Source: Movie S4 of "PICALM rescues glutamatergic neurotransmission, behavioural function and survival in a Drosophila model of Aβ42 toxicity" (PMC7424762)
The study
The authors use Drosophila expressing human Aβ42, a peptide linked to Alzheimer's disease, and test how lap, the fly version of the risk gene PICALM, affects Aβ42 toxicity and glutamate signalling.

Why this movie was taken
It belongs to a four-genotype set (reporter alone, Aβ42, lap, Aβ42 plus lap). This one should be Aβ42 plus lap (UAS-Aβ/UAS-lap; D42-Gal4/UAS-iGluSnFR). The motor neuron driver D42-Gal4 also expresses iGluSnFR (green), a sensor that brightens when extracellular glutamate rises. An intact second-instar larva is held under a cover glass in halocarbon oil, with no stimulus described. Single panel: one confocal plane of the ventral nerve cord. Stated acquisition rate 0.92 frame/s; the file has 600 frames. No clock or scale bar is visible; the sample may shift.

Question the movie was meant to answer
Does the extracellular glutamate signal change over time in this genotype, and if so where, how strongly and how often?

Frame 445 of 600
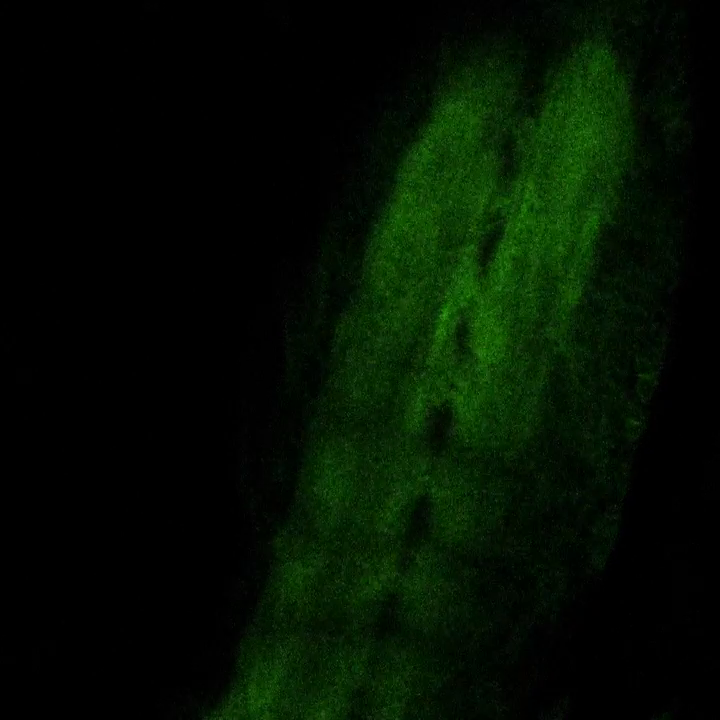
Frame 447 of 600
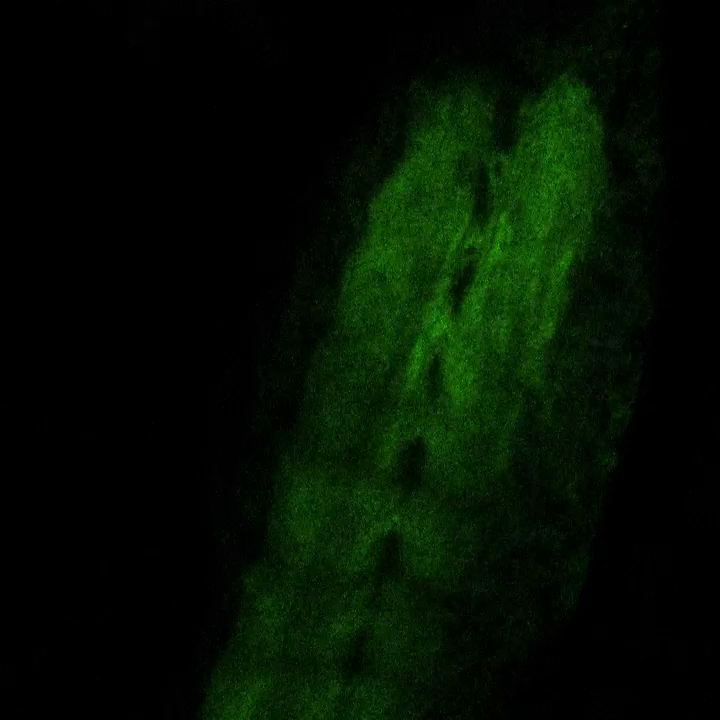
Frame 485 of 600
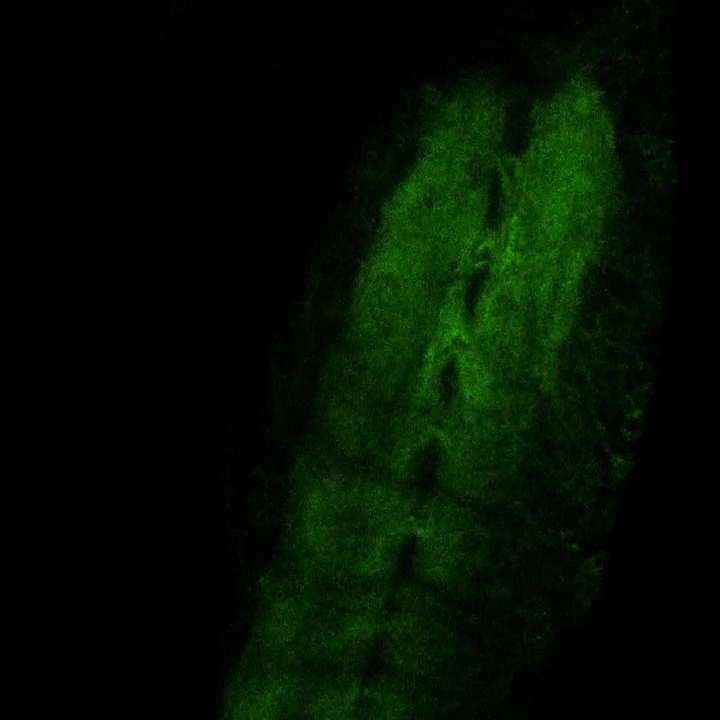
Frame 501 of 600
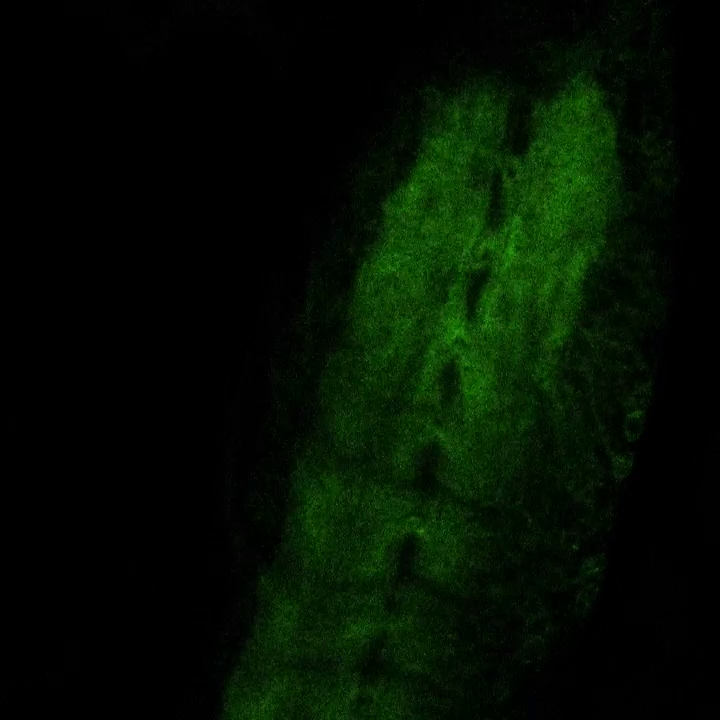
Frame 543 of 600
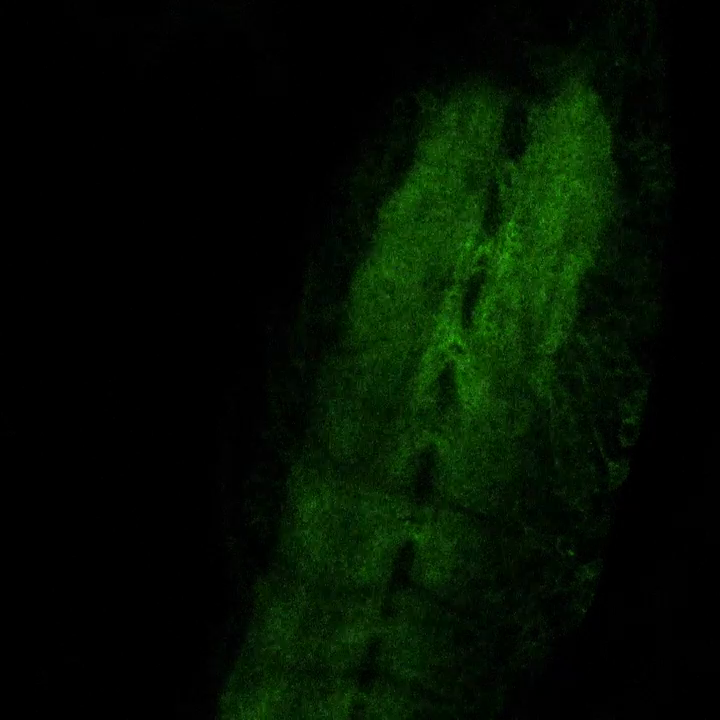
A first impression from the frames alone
One glutamate wave runs backward compared with the others, more slowly, and follows movement instead of leading it. Seen: notes 15 and 17 record the cord jolting at 486-489. The outer neuropil then peaks at the separated end at 491, the next stretch at 494 and the one beyond at 496, about two to three frames per gap. Pulses with a readable order at 143, 224, 281, 369 and 545 run the other way at about one gap per frame and come before the slide. Direction, speed and order relative to movement therefore all change in the same event. Established: larval motor circuits make forward and backward segmental waves, and forward waves are slower in isolated nervous systems. Inference: if the separated end is posterior, this is one forward-type event among backward-type ones, so the same glutamate-receiving site is used by two motor programmes. Only one such event exists, and blur at 486-489 could hide its onset.

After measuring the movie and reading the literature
One tail-to-head glutamate wave among head-to-tail ones
In a squeezed, living fly larva, one wave of glutamate signal travelled along the nerve cord in the opposite direction to six other waves in the same movie, probably tail to head; waves in both directions are already known in this animal, and the claims that this one was unusually slow or uniquely tied to movement did not hold up.

A larva crawls by passing activity along its nerve cord one segment at a time, tail to head to go forward and the reverse to back up. One glutamate wave in this movie was said to run backward compared with the others, more slowly, and after movement instead of before it.

Two of those three claims fail. On the same band, over the tip and next sites, two ordinary waves (225, 282) are as slow, about 1.6-1.7 frames per segment against about 1.5; the rest take 0.65 to 1.1. An earlier fit of mine that left out the tip gave a cleaner contrast, and should not be relied on. And the ordinary-direction wave at 53 also follows a jolt. It is true that 6 of the 7 waves in that direction come before the cord's main slide.

The direction claim holds. After registration, the dimmer band's outer edge brightens one segment after another from the separated end at frames 491, 493, 494 and 496, reaching 79 percent above baseline against noise of 3-4 percent. Dividing by inner neuropil keeps the order, and raw frames show it. In repeated measurements with shifted regions the centroid order never reversed; the onset order held in 90 percent and was uninformative on the other band. Of 8 readable events, 6 run the other way firmly, 1 (370) probably, and 1 is this wave. Five more were unreadable, three of them leaning its way during slides.

The separated end is probably the tail, judged from nerves running past it and the narrowing cord in sister movies. That is inference. If right, this is a forward-type wave. Waves in the same direction occur in 2 of the 3 other movies (5 events in movie 2, 3 in movie 3), and movie 2 also has 2 opposite ones, so nothing points to Abeta plus lap.

Both directions are known from calcium imaging of isolated cords (PMC4637366; PMC4918770). The source paper mentions waves along the axis, but the passages searched do not discuss direction, and its Figure 2 follows one spot during what matches the first minute of this file. Its cited precedent for glutamate waves could not be opened and may already show this.

What is left is modest: in an intact larva, the same glutamate-sensing sites light in waves of both directions. Which cells release the glutamate, whether muscles contracted, and whether the jolt triggered the wave are untested. Faster imaging of larvae of marked orientation, with the body wall in view, would settle them.

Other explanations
1. Motion or focus artefact of the 486-489 jolt (about 0.07). For: it directly precedes; patches at 151-156, 231 and 324 do coincide with displacement; the tip site may still be affected at 490-491. Against: registration correlation 0.88-0.94 at 490-497, foci visible in raw frames, dF/F 0.79 in settled tissue, ratio keeps order.
2. Separated end is anterior, so forward and backward swap (about 0.08). Against: flanking nerves and taper in movies 1 and 2. Speed cannot decide it, because the contrast did not hold.
3. Sensory or mechanical response to the jolt, or a wave triggered by it (about 0.1). For: it follows movement, as does the wave at 53. Against: ordered segmental spread; two tip-to-trunk waves occur with steps of no more than 3 px in the 12 frames before (movie 2 frame 156, movie 3 frame 55); but movie 2 waves at 342 and 359 do follow steps of 30 and 19 half-resolution px, so this is not excluded.
4. Effect of Abeta plus lap (about 0.01). Same direction appears in the files numbered for Abeta alone and lap alone; one larva each, so frequency is untested.

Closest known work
PMC4637366 (opened in passages) is nearest: isolated larval CNS, GCaMP in OK371 neurons. Same: segmental waves in both directions in one preparation. Differs: calcium, isolated CNS; forward slower (1.6 vs 0.7 s per segment), which I could not establish here.
PMC4918770 (opened in passages): whole-CNS calcium, forward 9.3-10 s and backward 4.7-5 s. Same two directions; differs in reporter and preparation.
PMC4829418 (opened in passages): GDL interneurons active in both directions, A27h forward only; mentions glutamatergic premotor inhibitory neurons, a possible glutamate source. No glutamate imaging in the passages read.
PMC5348542 (opened in passages): no glutamate-sensor result there.
PMC4559423 (listing only, a check, not opened).
Source ref. 50, cited for similar glutamate waves: not found and not opened, so it may already show both directions.
Left as new: both directions at the same glutamate-sensing sites in an intact, confined larva.

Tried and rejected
Rejected: speed difference as a firm claim (225 and 282 equally slow). Rejected: unique order relative to movement (53 also follows a jolt). 6 of the 7 trunk-to-tip events (36, 144, 190, 225, 282, 370) have steps of at most 3 px in the 12 frames before and 12-61 px after, so most do lead movement; 53 does not. Rejected: duplicate frames; focus (ratio). The automatic monotone rule missed visible trunk-to-tip waves and its counts were replaced by; its right-band call at 326 falls within a displacement. Failed runs: a check (library version) and a check (fit error, rerun as 39). Events in movies 2 and 3 were chosen by eye.

